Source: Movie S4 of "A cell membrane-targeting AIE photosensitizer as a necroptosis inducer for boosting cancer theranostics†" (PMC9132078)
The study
The authors made a light-activated fluorescent compound (a photosensitizer, TBMPEI) meant to produce reactive oxygen species when illuminated, and test what it does to cultured cancer cells under light.

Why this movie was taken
It is the control for the authors' live confocal movies of compound-treated cells. The cells here have no TBMPEI and are stained only with Hoechst 33342 (blue, DNA in nuclei; 1 µM in the related experiments). They are presumably 4T1 mouse breast cancer cells, the model line used in this part of the study. The grey background appears to be a transmitted-light image. One field, single merged panel. The light source in the matching treated movies was the microscope's 488 nm laser, with 60 loops over about 6 min; this file also has 60 frames, so about 6 s per frame if the same settings were used. No clock or scale bar is printed.

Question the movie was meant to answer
What, if anything, happens to the nuclei and their Hoechst signal during repeated laser scanning without the compound?

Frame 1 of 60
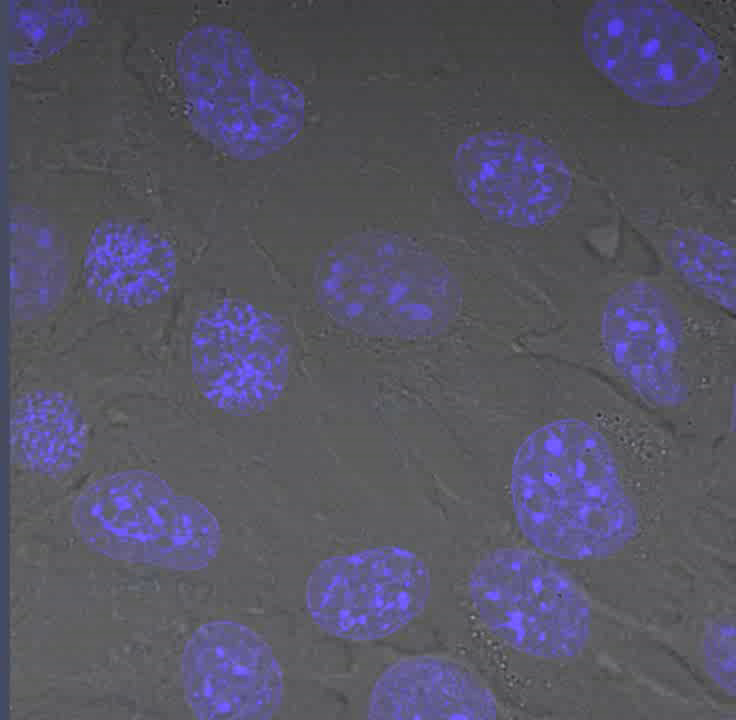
These are adherent cells, presumably 4T1 mouse mammary carcinoma, whose DNA is labelled with Hoechst 33342, a membrane-permeant dye that binds the minor groove of AT-rich DNA. Mouse pericentromeric satellite repeats are AT-rich and cluster into chromocentres, so most nuclei here carry several bright heterochromatin foci in a dimmer euchromatin haze. The darker, rounded gaps they border are probably nucleoli. A thin bright rim in several nuclei fits heterochromatin held against the lamina.

The experiment asks whether repeated scanning alone harms these nuclei. Without TBMPEI, the main added photosensitizer is missing, so light should generate little reactive oxygen beyond what Hoechst and endogenous flavins or porphyrins produce. Damage could appear as shrinkage, chromatin collapse or blebbing; dye loss or bleaching would dim the signal.

At the start the population looks healthy: the interphase nuclei are large, smooth-edged ovals, some indented or bilobed as is common in cancer cells, and the cells lie spread flat with granules, probably vesicles or lipid droplets, beside some nuclei. Three neighbouring nuclei differ, their chromatin gathered into many short, dense clumps across a rounded nucleus. This is probably late G2 or prophase condensation; stress-induced compaction is possible, but the surrounding nuclei do not share it.

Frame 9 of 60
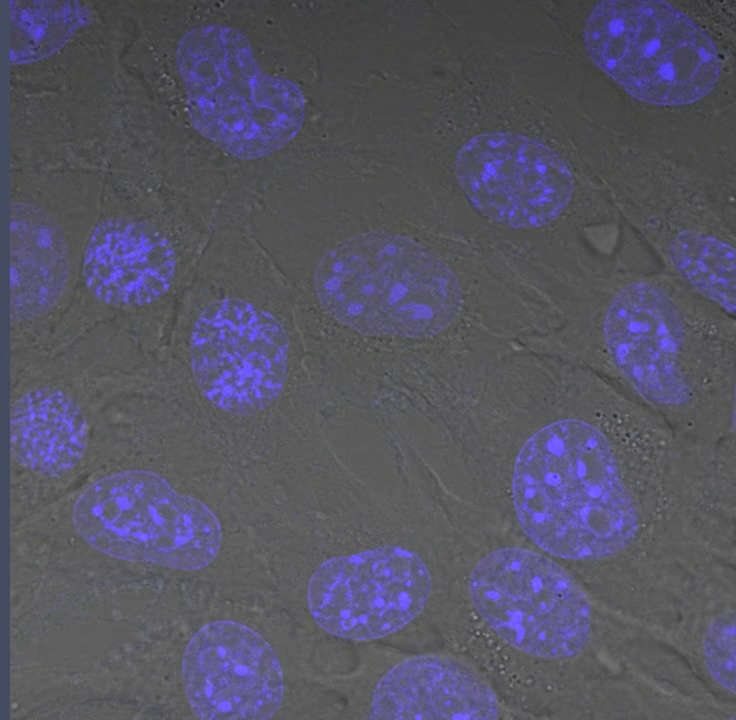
The nuclei hold steady through the first eight or so scans, probably under a minute of exposure. Each keeps its outline and size, and the same chromocentres stay in the same places around the same nucleolar gaps. On this timescale, interphase heterochromatin is known to be tethered to the lamina and nucleoli and to jiggle only locally, so a fixed pattern is what an intact nucleus should show. Hoechst stays about as bright on the DNA, which argues against appreciable bleaching or dye loss so far. The crisper rims and strands come from a sharper image, not from new condensation.

The three nuclei with clumped chromatin neither shrink nor fuse into the smooth, dense masses of pyknosis. Their clumps now resolve as short threads within a rounded nuclear territory, which strengthens the prophase reading over stress compaction. The cells remain spread, without blebs, and the granules stay clustered beside their nuclei, so no light injury is visible yet.

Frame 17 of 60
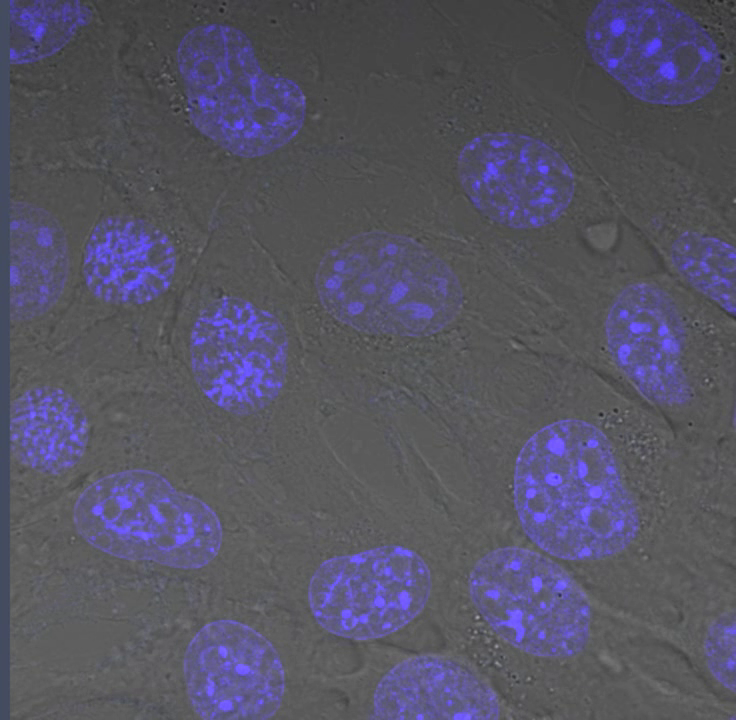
The nuclei still show no response to the scanning, now probably about a minute and a half in. Chromocentres keep their positions around the nucleoli, the peripheral rims stay continuous, and Hoechst remains about as bright on the DNA. Any reactive oxygen from the dye or the cell's own chromophores is therefore not causing visible chromatin collapse, and bleaching is slight at most.

The three nuclei with condensed threads also hold their rounded territories, with no sign of chromosomes dispersing or congressing. Prophase in cultured mammalian cells commonly takes many minutes, so this pause does not show arrest, though it cannot exclude one.

The cytoplasm is less static: granules beside some nuclei shift slightly, and the small, probably cell-free gap among neighbouring cells becomes less angular. This probably reflects vesicle movement and cell-edge remodelling in living cells, although a small focus change could contribute. No blebs or retraction accompany it.

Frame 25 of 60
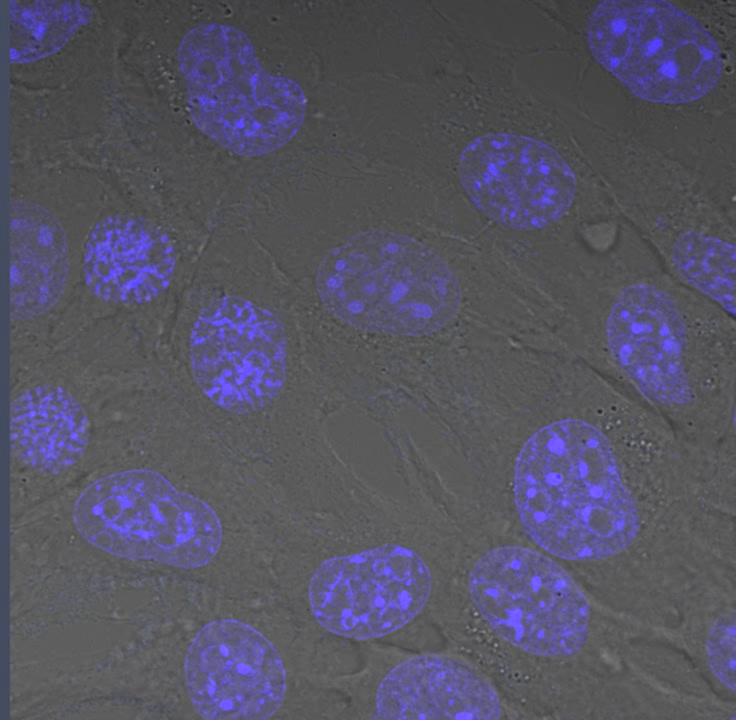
The nuclei still tolerate the scanning without visible injury, now probably nearly two and a half minutes in. Hoechst-stained chromocentres stay in the same places around the nucleoli, the peripheral rims are unbroken, and nuclear size and brightness hold. Dye binding and nuclear envelope shape therefore appear stable under this light dose, though subtler damage, such as DNA breaks or oxidised bases, would not show with this stain.

The three nuclei with condensed threads also keep their pattern, still consistent with slow prophase but not proof that mitosis is advancing.

Outside the nucleus just across the cell edge from the small gap, a Hoechst-positive body about a tenth of a nuclear width becomes clearer, its contrast roughly doubling since frame 17. It may be a micronucleus. It was faintly present earlier, so it is more likely coming into focus than newly formed.

Granules beside the large indented nucleus rearrange from scan to scan yet remain a perinuclear cluster, probably by motor-driven or thermal movement; the sampling is too coarse to separate these. The gap between neighbouring cells holds its blunted shape, so its earlier rounding has not become progressive retraction.

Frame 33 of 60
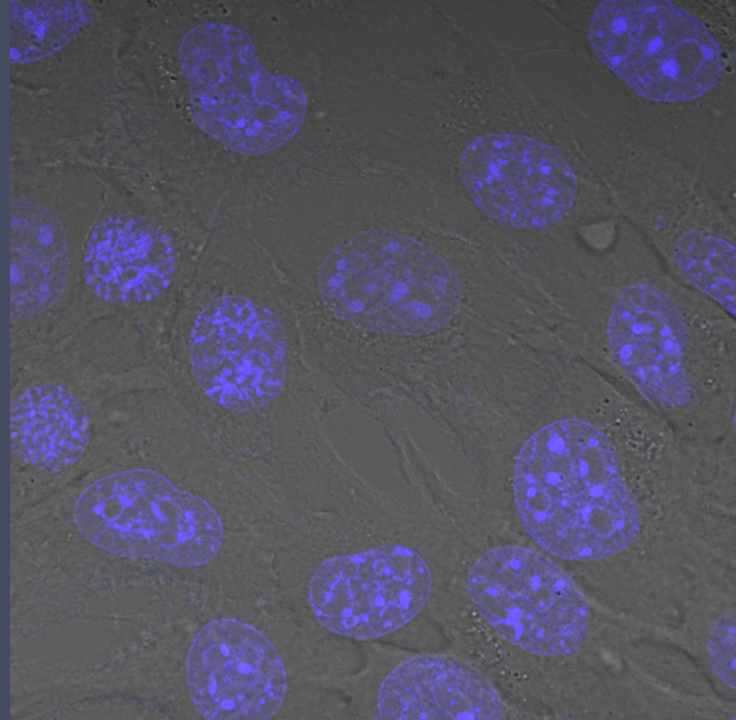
The nuclei remain structurally stable probably a little over three minutes into scanning: the same chromocentres border the same nucleoli, outlines hold, and Hoechst shows no sustained dimming. Scanning without TBMPEI still causes no visible nuclear collapse or obvious bleaching.

The three condensed nuclei also keep their thread patterns. In the larger oval one, threads still curve around a rounded chromatin-poor space, and its smaller neighbour holds a clearer one; both are probably nucleoli. Nucleoli are dismantled during prophase (PMC8823707), so these cells have probably not reached nuclear envelope breakdown, and the lack of progress over minutes is unsurprising.

Cytoplasmic movement continues. Granules beside the large indented nucleus reshuffle, and a dark spot over one of its chromocentres slides from the middle of the focus toward its edge. It is probably a granule lying above or below the nucleus, so the chromatin itself need not have changed. The gap between neighbouring cells keeps its blunted outline.

Beside the large nucleus cut by the field border, a thin, beaded cell process between two smooth, probably cell-free spaces now reaches the neighbouring cell as one continuous strand. The cells are probably still extending or tightening contacts under the light, although a focus change may help it show.

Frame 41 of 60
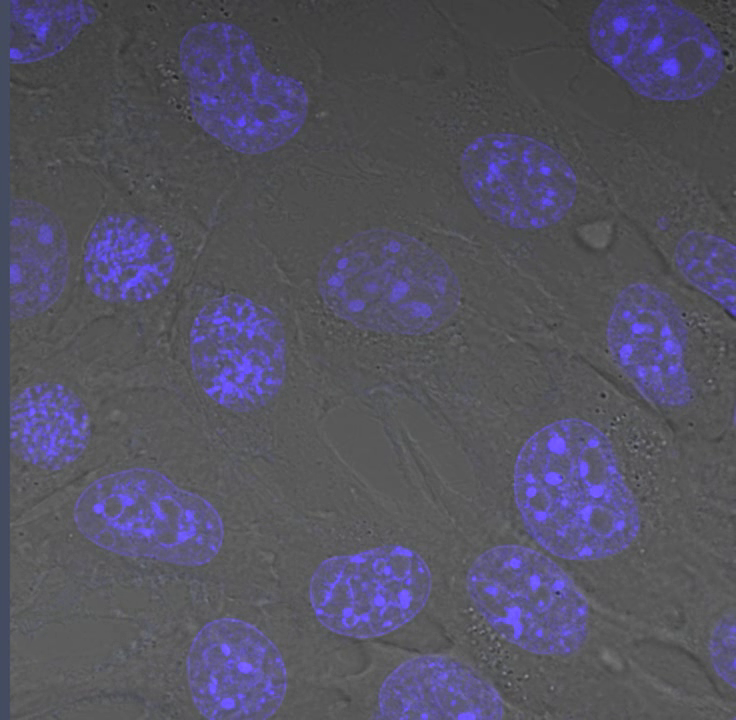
The interphase nuclei still withstand the scanning, now probably about four minutes in: chromocentres keep their places around the nucleoli, rims stay unbroken, and Hoechst shows no clear dimming. Any slow build-up of oxidative damage remains below what this stain can show.

The three condensed nuclei also keep their threads, size and shape. In the larger oval one the threads still arch around the same rounded chromatin-poor space, so there is no sign of nucleolar disassembly. The one at the field edge alters slightly more in fine texture, as a small change in focal depth would produce. The threads neither spill out nor gather into a plate, so there is no sign of envelope breakdown.

The cell margins are more active than the chromatin. Beside the large nucleus cut by the field border, the process bridging two smooth, probably cell-free spaces darkens and straightens, while a second strand that crossed one of these spaces thins and kinks. One contact probably strengthens as another is let go, which needs a working cytoskeleton. Perinuclear granules keep reshuffling, and the cells stay spread without blebs.

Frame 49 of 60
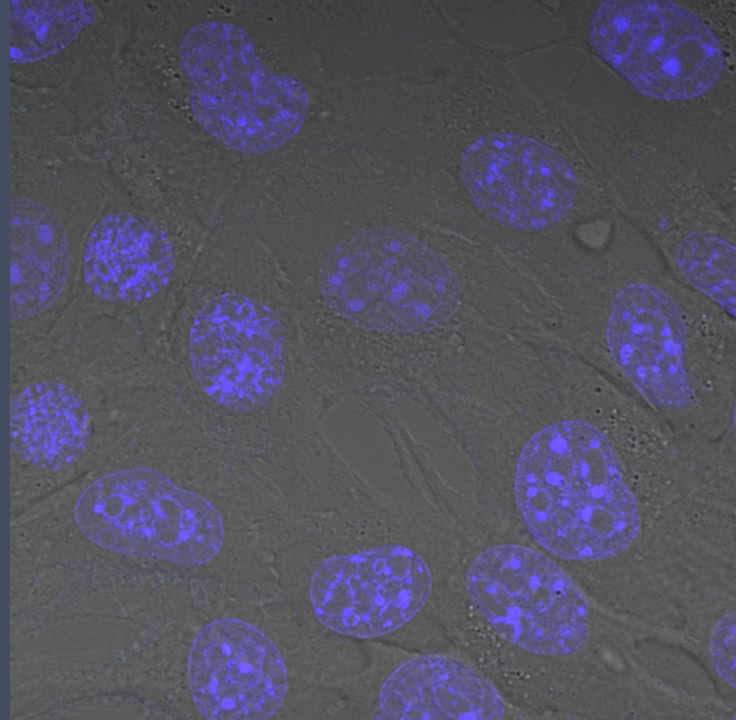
The nuclei still show no injury response, now probably nearly five minutes into scanning. Chromocentres keep their arrangement and the peripheral rims stay continuous, so the dye and the cells' own chromophores have not driven visible chromatin collapse. Hoechst now diverges between cells: the central nucleus and the oval one beside the gap are roughly 5 to 10% dimmer than early on, while the condensed nucleus at the field edge is about as much brighter. Uniform bleaching cannot explain opposite trends, so a slow change in focal depth across cells of different height is likelier.

The three condensed nuclei keep their size and separate threads. Their chromosomes remain within the same territories, with no evidence of envelope breakdown or a metaphase plate. Some interphase nuclei show nucleolar gaps more distinctly, notably the compact oval one beside the granule-rich cell. Because their chromocentres stay put, the same focal shift is likelier than nucleolar remodelling.

Beside the large nucleus cut by the field border, the second strand now ends freely and has shortened toward that cell, probably a thin process retracting after losing its far attachment. Two clear rounded vesicles stand out near the central nucleus; they have sharpened gradually, so they may be entering focus rather than swelling. Granules continue to rearrange, and the cells remain spread and unblebbed.

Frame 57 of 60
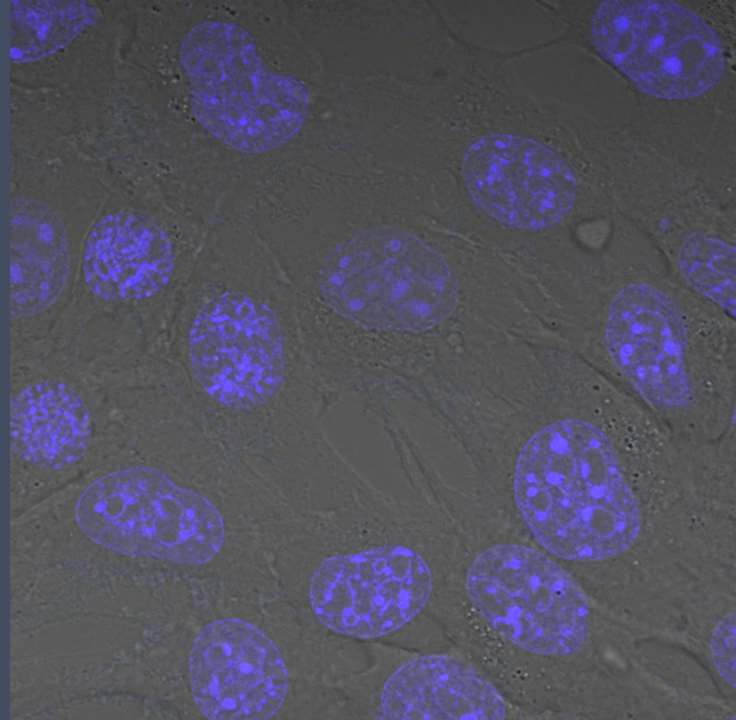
The nuclei end the sequence much as they began it, probably after more than five and a half minutes of scanning. Chromocentres still border the same nucleoli and rims are continuous. Hoechst falls by no more than about a tenth in several nuclei and rises slightly in others, so any bleaching is mild and hard to separate from focus. A faint extranuclear haze, perhaps mitochondrial DNA staining or NAD(P)H autofluorescence, does not rise, so there is no sign of dye or DNA leaking from the nuclei.

The larger oval condensed nucleus keeps its threads in place, still curving around rounded chromatin-poor spaces, so its probable nucleoli persist. None of the three condensed nuclei visibly advances through mitosis.

Beside the large nucleus cut by the field border, the shortened strand has almost vanished, while the remaining process stands as a continuous dark cord to the neighbouring cell. Focus may add to its contrast, but loss of one strand beside a strengthening one suggests the cell edges are still remodelling. Granules still shift near the nuclei, and the cells stay spread without blebs.

If the treated cells received the same light, rapid nuclear collapse there would need more than scanning alone. This control cannot exclude delayed damage or test the compound's effect in the dark.

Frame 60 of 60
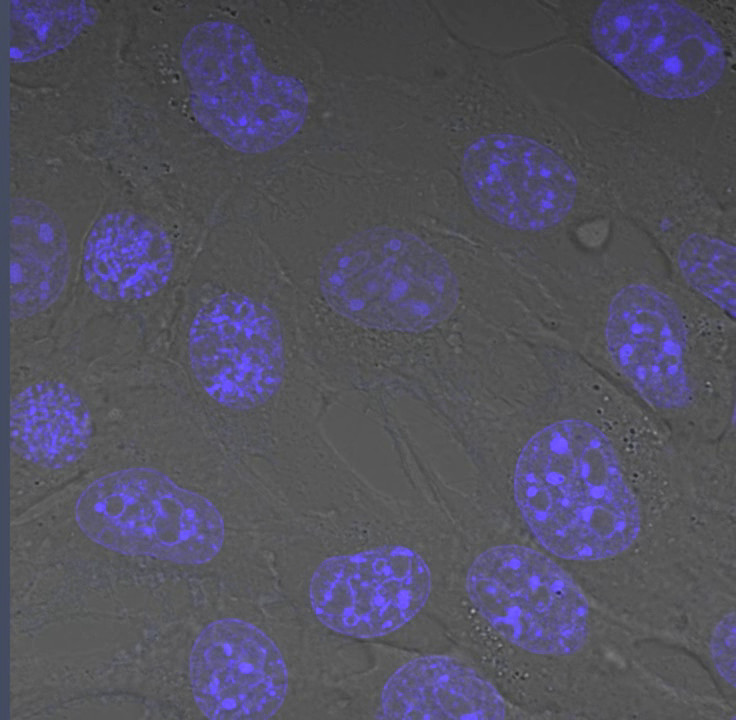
The nuclei finish the scanning series, probably about six minutes, without visible injury. Over the last three scans, chromocentres, nucleolar borders and peripheral rims stay in place, and Hoechst holds steady. The light and dye together have not produced enough damage to collapse chromatin or rupture a nucleus, although DNA lesions or later death would be missed.

The three condensed nuclei keep their threads to the end. Three such nuclei among about eighteen, with no metaphase or anaphase in view, is a high share for an unsynchronised culture, so extended G2 condensation or another compact chromatin state is as plausible as prophase. The pattern was there from the first frame, so this movie's scanning did not create it.

Granules beside the large indented nucleus make small shifts again. The dark spot remains over the edge of the same chromocentre, as expected of a granule lying above or below it. The small Hoechst-positive body outside the nucleus across from the gap also stays beside that nucleus, consistent with both belonging to one cell.

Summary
Hoechst binds AT-rich DNA in these adherent, presumably 4T1 cells, so it marks mouse-type chromocentres, the peripheral heterochromatin rim and, by exclusion, the nucleoli. Tethering to the lamina and nucleoli is known to hold interphase heterochromatin in place, and without TBMPEI the light should generate little reactive oxygen.

The interphase nuclei keep the same basic architecture from frame 1 to frame 60, probably about six minutes. Outlines stay smooth, median nuclear area changes by about 1%, and no nucleus collapses, fragments or ruptures. Nucleolar borders sharpen in several nuclei, mostly as expected from focus drift. Three nuclei begin with finely condensed chromatin and stay condensed, with nucleolus-like spaces retained in two of them and no visible metaphase plate or envelope breakdown.

The cells remain spread and unblebbed. Nuclei glide by less than about a tenth of their length, in differing directions, and perinuclear granules rearrange throughout, probably by motor-driven or thermal motion. The small gap between neighbours blunts its pointed corner by frame 17 (about 1.6 min) and then keeps its shape and area while shifting. Near the large nucleus cut by the field border, one thin cell process becomes a continuous bridge by about frame 33 (3.2 min) and darkens into a cord, while a second strand comes loose and shortens by about frame 49 (4.8 min) and is almost gone by 57.

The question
Repeated scanning without the compound causes no visible nuclear injury: no pyknosis, fragmentation or spread of Hoechst into the cytoplasm. Hoechst is largely retained: the central, bilobed, elongated and gap-side nuclei fall by roughly 5 to 10%, while the edge condensed nucleus and the compact oval one gain a similar amount. Opposite trends fit focus drift across cells of different height better than uniform bleaching, though mild bleaching may contribute, and the brightest foci are saturated in this display.

The contrast is large. In the companion Hoechst movie that appears to show treated cells, the median nuclear area in the image plane falls by more than half and Hoechst over the starting nuclei by about 85% across 100 frames; nuclear movement out of the plane may contribute there.

The movie answers clearly for rapid, gross nuclear change, but only partly for signal loss, which needs raw intensities. It does not test DNA lesions, delayed death or the compound in darkness. Its value as a control depends on matching the treated cells' light dose, which is not documented here.

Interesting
1. Three of about eighteen nuclei hold condensed, thread-like chromatin. The cells may be in late G2 or early prophase, perhaps delayed there, or have another compact chromatin state. Hoechst 33342 is known to cause DNA damage, and the related dye SiR-Hoechst can hold cells in G2 after long exposure at 1 µM (PMC5962532), so the stain might contribute if applied long enough. I am confident of the pattern, but not its cause. Phospho-histone H3 (Ser10), cyclin B1 and γH2AX staining, plus hour-long imaging at low light, would separate these.

2. A small Hoechst-positive body lies outside the nucleus across the cell edge from the gap. It becomes clearer between frames 17 and 37, probably by entering focus, and travels with that nucleus at nearly constant spacing, which suggests both lie in one cell. It could be a micronucleus, which would suggest chromosome missegregation, or engulfed debris. My confidence is moderate that it belongs to that cell and low on what it is. A z-stack with lamin B1, centromere and cGAS staining would test it.

3. The gap moves opposite to the nuclei beside it, and nearby one cell process strengthens while another retracts, so cell edges probably keep remodelling under scanning. I am moderately sure, since stage drift alone should move everything together, though focus contributes. A membrane or actin reporter, with and without Arp2/3 or myosin inhibition, would test active remodelling.

